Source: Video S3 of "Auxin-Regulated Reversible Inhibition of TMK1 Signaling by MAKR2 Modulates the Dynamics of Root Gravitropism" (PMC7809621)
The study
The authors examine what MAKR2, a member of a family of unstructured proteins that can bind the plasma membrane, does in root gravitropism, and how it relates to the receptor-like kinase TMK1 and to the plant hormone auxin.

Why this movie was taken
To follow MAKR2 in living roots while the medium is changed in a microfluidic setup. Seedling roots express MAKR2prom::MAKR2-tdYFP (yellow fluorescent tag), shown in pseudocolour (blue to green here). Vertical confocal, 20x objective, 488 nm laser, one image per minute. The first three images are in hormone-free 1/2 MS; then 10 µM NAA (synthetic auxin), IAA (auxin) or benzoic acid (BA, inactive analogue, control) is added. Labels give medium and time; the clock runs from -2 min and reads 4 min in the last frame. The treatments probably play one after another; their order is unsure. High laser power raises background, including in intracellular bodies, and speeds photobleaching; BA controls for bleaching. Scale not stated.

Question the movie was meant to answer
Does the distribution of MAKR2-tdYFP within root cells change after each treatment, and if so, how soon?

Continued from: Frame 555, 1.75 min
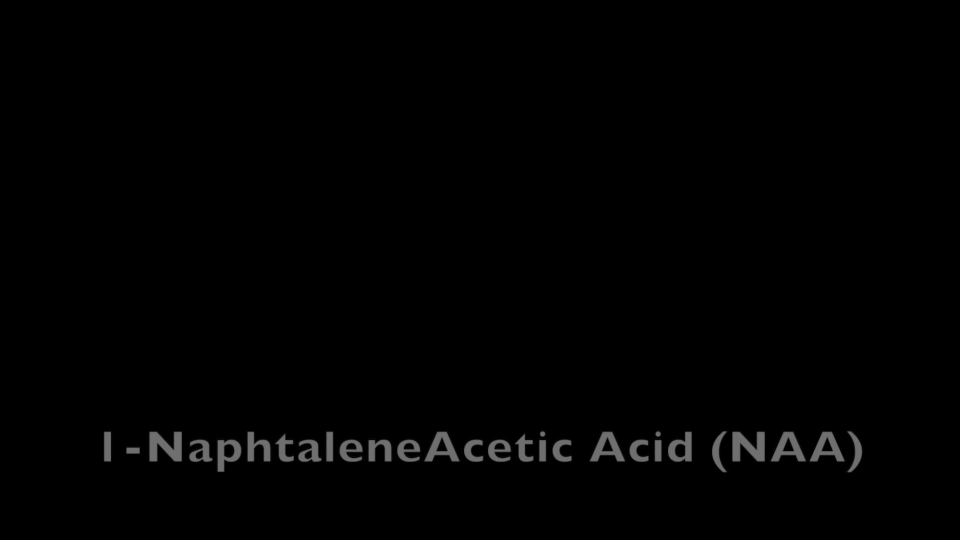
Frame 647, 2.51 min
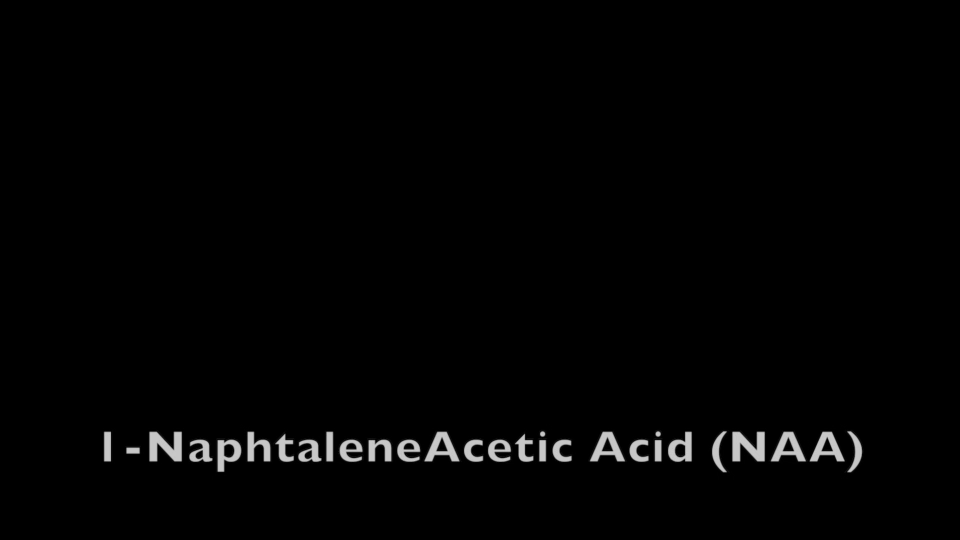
No root is in view yet: only the NAA title is showing, so this interval adds no evidence about MAKR2, and the label's positive time does not mean that any cell has met NAA.

When the root appears, which cells respond could be as informative as when. In other work, AUX1 is concentrated in particular root-tip tissues, including the lateral root cap and epidermis, so IAA uptake is uneven, whereas NAA should enter most cells more evenly by diffusion. If entry limits the response, NAA might release MAKR2 more uniformly across the files. If auxin is instead sensed at the cell surface, uptake should matter less and the two auxins could look alike. One image per minute may be too slow to separate these possibilities, and the weak MAKR2-tdYFP in the central files would make release there hard to judge.

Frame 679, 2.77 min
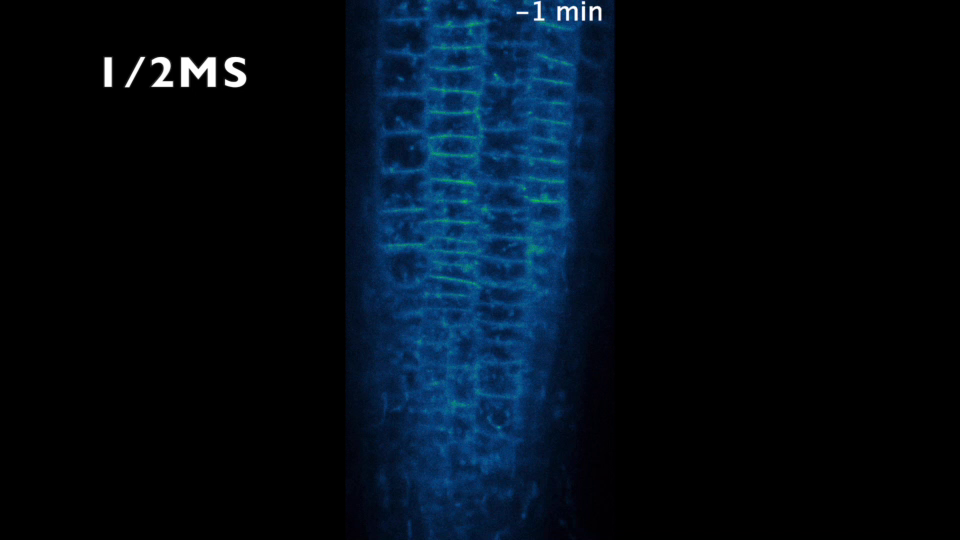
A third root, still in hormone-free medium, keeps most of its visible MAKR2 at the plasma membrane. MAKR2-tdYFP marks the end walls most strongly in two files, with weaker outlines in the file between them and in a file of larger, dark-centred cells beside them.

From -2 to -1 min the membranes dim markedly, and the interiors darken with them instead of gaining signal. That is the opposite of release into the cytosol, so bleaching, probably with a focus change, explains it better. Outlines nearest the tip lose the most clarity, including those of a boxy cell that had stood out, which favours some shift in optical plane. With this steep baseline fade, an NAA response will have to show as blurred walls against interiors that hold or gain signal.

The files move tipward together with end-wall spacing nearly unchanged, so these meristem cells are not visibly lengthening. Growth farther up or drift could move them.

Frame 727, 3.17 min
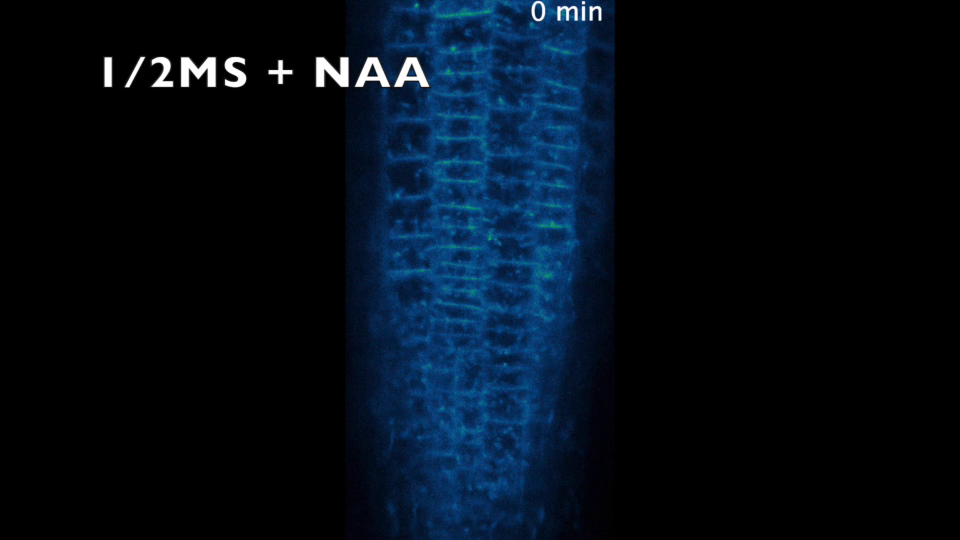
The root cells complete their hormone-free baseline with MAKR2 still mostly at the plasma membrane. As in the other runs, the 0 min image appears before the treatment label and is probably the last image before NAA.

MAKR2-tdYFP again loses much of its strength along the end walls of both strong files, yet the walls remain distinct lines, and the larger cells beside them keep dark interiors. Nearer the tip, outlines blur into haze and a boxy cell loses its shape. With no auxin expected yet, bleaching plus a shift in optical plane is the likeliest cause, so blurring there will be weak evidence later. The strong files and the large cells are the better places to judge release.

The tissue advances tipward by about one short cell length, with wall spacing unchanged, and also shifts slightly sideways. Growth from elongating cells farther up may contribute, but the sideways shift suggests some drift or bending.

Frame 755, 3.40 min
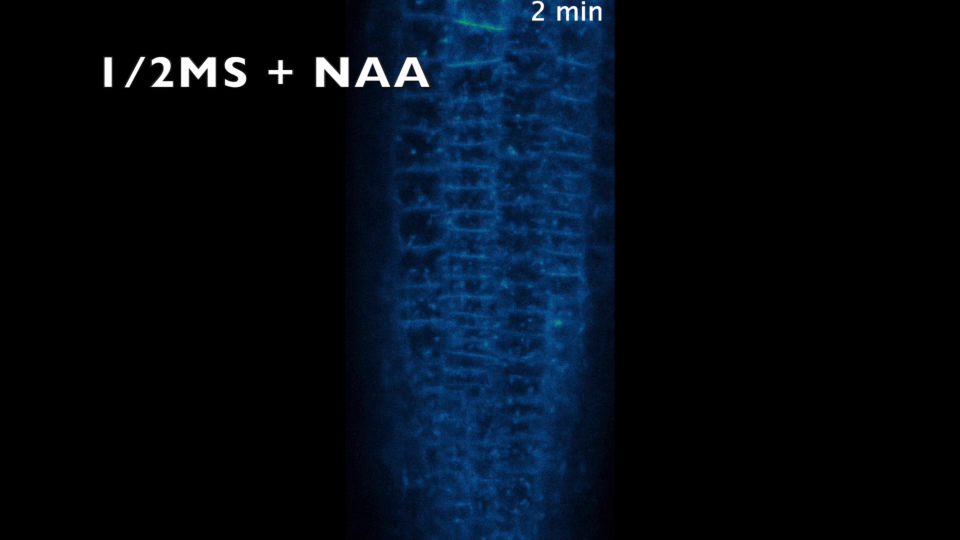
Root cells still hold some of their MAKR2 at the plasma membrane two minutes into NAA, without the abrupt blurring seen under IAA. MAKR2-tdYFP dims on the end walls of both strong files by 1 min and again by 2 min, yet thin lines remain. The haze between these walls changes less than the walls do, so partial release is possible, but the large neighbouring cells keep dark interiors and show no clear cytosolic gain.

An end wall that entered from farther up the root at 1 min is still bright at 2 min, while the next wall tipward, in view longer, has faded. Newly arriving tissue has probably had less laser exposure, which supports bleaching, although its cells may also express more MAKR2 or respond less.

If NAA acts here, its effect is weaker or slower than IAA's, perhaps through different uptake or perception. The tissue keeps moving tipward and sideways with wall spacing nearly unchanged, so no growth arrest is evident.

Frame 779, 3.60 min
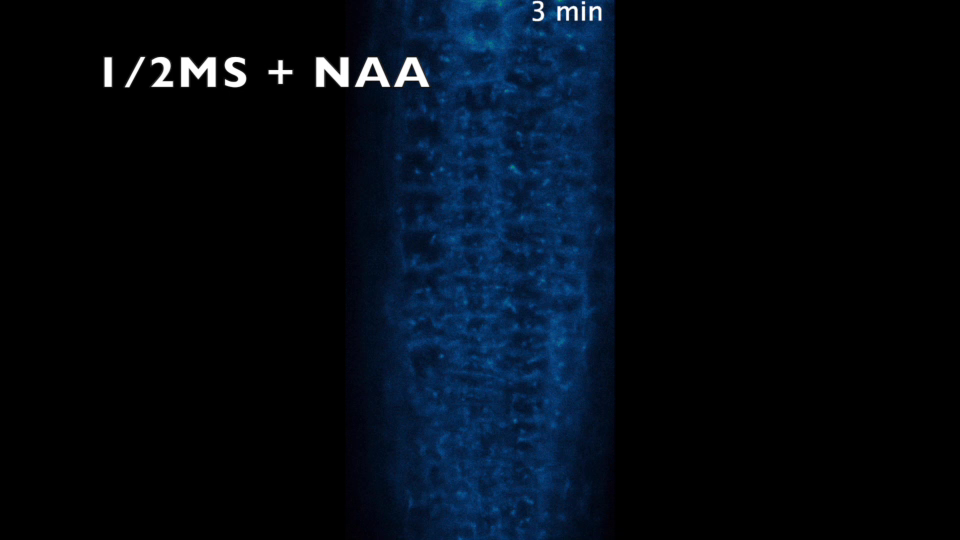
Root cells now release much of their MAKR2 from the plasma membrane, between 2 and 3 min of NAA. MAKR2-tdYFP loses its sharp end-wall lines in both strong files in one step, faster than in the preceding minutes, while the haze between them largely holds. Even the bright wall recently arrived from farther up the root, little exposed to the laser, loses about a quarter of its signal and spreads into a faint broad band, while the cell rootward of it holds its haze around a rounded dark gap, probably a nucleus or vacuole, that was already there. Bleaching should not act this abruptly. The large cells' outlines weaken too, so they may also be responding or a focus change may contribute, but many dots remain crisp.

The change resembles the IAA step, only later and on top of steeper earlier fading. Slower medium arrival, uptake or perception could cause the delay, which one root cannot resolve. Two auxins, unlike benzoic acid, now dislodge MAKR2, favouring auxin sensing over acid load and making strong carrier-driven proton entry less necessary.

The tipward advance, steady until now, drops by about a fifth in this same minute. As in the IAA root, slowing coincides with release, which fits growth inhibition by auxin, though drift remains possible.

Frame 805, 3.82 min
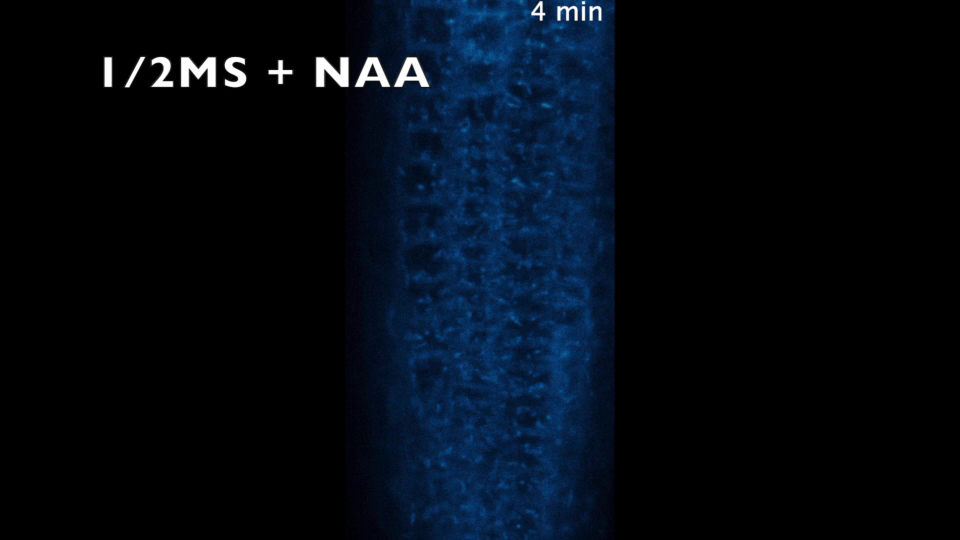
The root cells end the NAA run, at 4 min, with no sign that MAKR2 is being recaptured at the plasma membrane. Release again looks like a step followed by a plateau, though only one image follows the step. MAKR2-tdYFP remains diffuse in the two formerly strong files, with a few faint wall traces that soften a little further. The haze dims slightly, including around the rounded dark gap in the cell nearest the top, as bleaching would predict; loss of released MAKR2 is possible but not indicated.

The dots still rearrange without clearly accumulating, and one bright body simply travels tipward with the tissue, so uptake into endosomes gains no support. The tipward advance slows again, to about half its pace at the NAA switch, with wall spacing unchanged. The meristem is thus carried along more slowly, as expected if auxin inhibits elongation farther up. Sideways movement slows as well, so drift or bending may account for part of this.

Across the three roots, both auxins, but not benzoic acid, displaced MAKR2 within minutes, IAA by 1 min and NAA by 3 min. This fits auxin-triggered weakening of membrane attachment. TMK1's role, reversibility and the cause of NAA's delay remain untested here.

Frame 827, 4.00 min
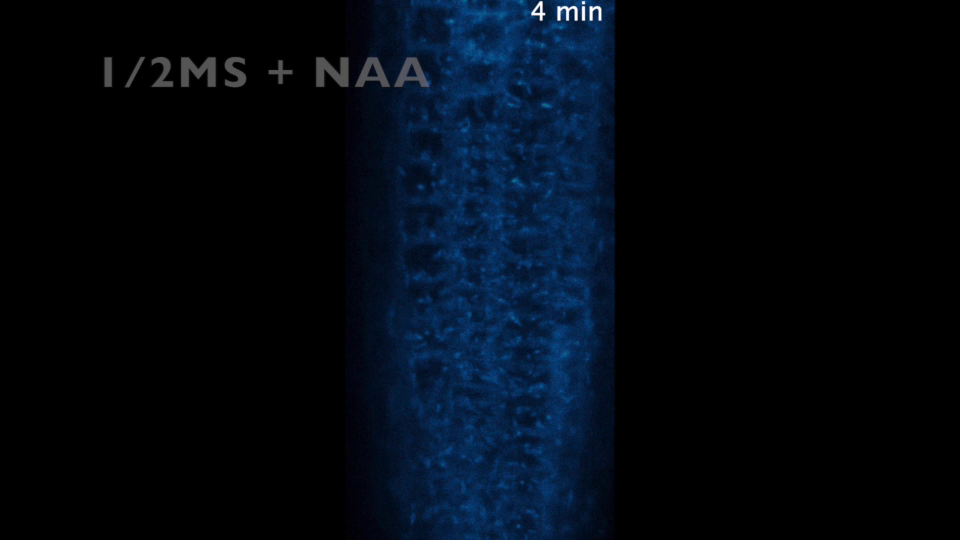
The root cells show no further change: this is the same 4 min NAA image held until the movie ends, so the unaltered MAKR2-tdYFP haze is not added evidence that the released state is stable. The plateau after NAA still rests on the 3 and 4 min images alone.

What release does for the cell is not visible here. By analogy with BKI1, which in other work restrains its receptor kinase until it leaves the membrane, MAKR2 may hold back signalling at the plasma membrane, perhaps by TMK1, and auxin may lift that brake within minutes. In a bending root, uneven auxin could then release MAKR2 more on one side than the other. That remains a guess, because here the whole tip was bathed in a high dose. Washing auxin out, or repeating the treatment in roots lacking TMK1, would test reversibility and dependence on the kinase.

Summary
MAKR2, an unstructured protein, probably clings to the inner face of the plasma membrane through positively charged stretches, an attachment that can be reversed quickly. In all three roots, cells in hormone-free medium (-2 to 0 min) held MAKR2-tdYFP at the membrane, most strongly at transverse end walls. It faded there without a clear interior gain, as bleaching and small focus shifts predict.

Benzoic acid brought only gradual fading: at 4 min the control root's end walls remained distinct against dark interiors. Under IAA, cells abruptly lost a third to a half of their wall-over-interior signal by 1 min, while a diffuse interior haze nearly held, and they stayed that way to 4 min. Under NAA, thin membrane lines persisted at 2 min, then mostly blurred away by 3 min and had not returned at 4 min.

In both auxin roots, the tissue's tipward advance began to slow in the same minute as MAKR2 left the membrane.

The best explanation is that auxin weakens MAKR2's attachment and shifts it into the cytosol, too fast for new gene expression to be the likely cause. Phosphorylation, possibly involving TMK1, is a guess.

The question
Yes: MAKR2-tdYFP moves from a mainly membrane to a diffuse distribution after both auxins, but not visibly after benzoic acid. Loss appears between 0 and 1 min in IAA and between 2 and 3 min in NAA, each time to about one minute.

The movie answers partly. The contrast between treatments is clear: compare benzoic acid at 4 min with IAA at 1–2 min, and NAA at 2 min with NAA at 3 min. The NAA step is less clean, because that root faded steeply from the start. Cytosolic entry is less certain, because interiors hold rather than brighten, fluorescence falls overall, background contributes to the haze, and focus may shift. There is one root per treatment, no washout, and exact medium arrival is unknown.

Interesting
1. MAKR2 is stronger at transverse end walls than at side walls before treatment. Two abutting membranes and the optical plane could explain this, or MAKR2 may be polarised. The pattern is clear; polarity is uncertain. Plasmolysis, or mosaic expression beside an even membrane marker, would test it.

2. NAA acts about two minutes later than IAA, though also with a step. Uptake or perception could differ, or medium may simply arrive later. The delay is clear in these roots, but confidence in a biological cause is low. Replicates with a tracer dye in the medium, a dose series and *aux1* mutants would help.

3. Tipward advance slows when MAKR2 is released. In IAA it falls by nearly half by 1 min and to about a quarter by 4 min; in NAA it stays steady to 2 min, then falls by about a fifth at 3 min and to half at 4 min. Auxin is known to inhibit root elongation within about two minutes (PMC10264606), so both may report auxin reaching its sensors. The slowing is clear; confidence that it is growth is moderate, and that release causes it, low. The NAA root first advanced more than one cell length per minute and also moved sideways, so drift probably contributes, and the benzoic acid root hardly moved, so it is no control for this. Tracking the tip and elongation zone against fixed marks in the chamber, in wild type and *makr2* mutants, would test it.

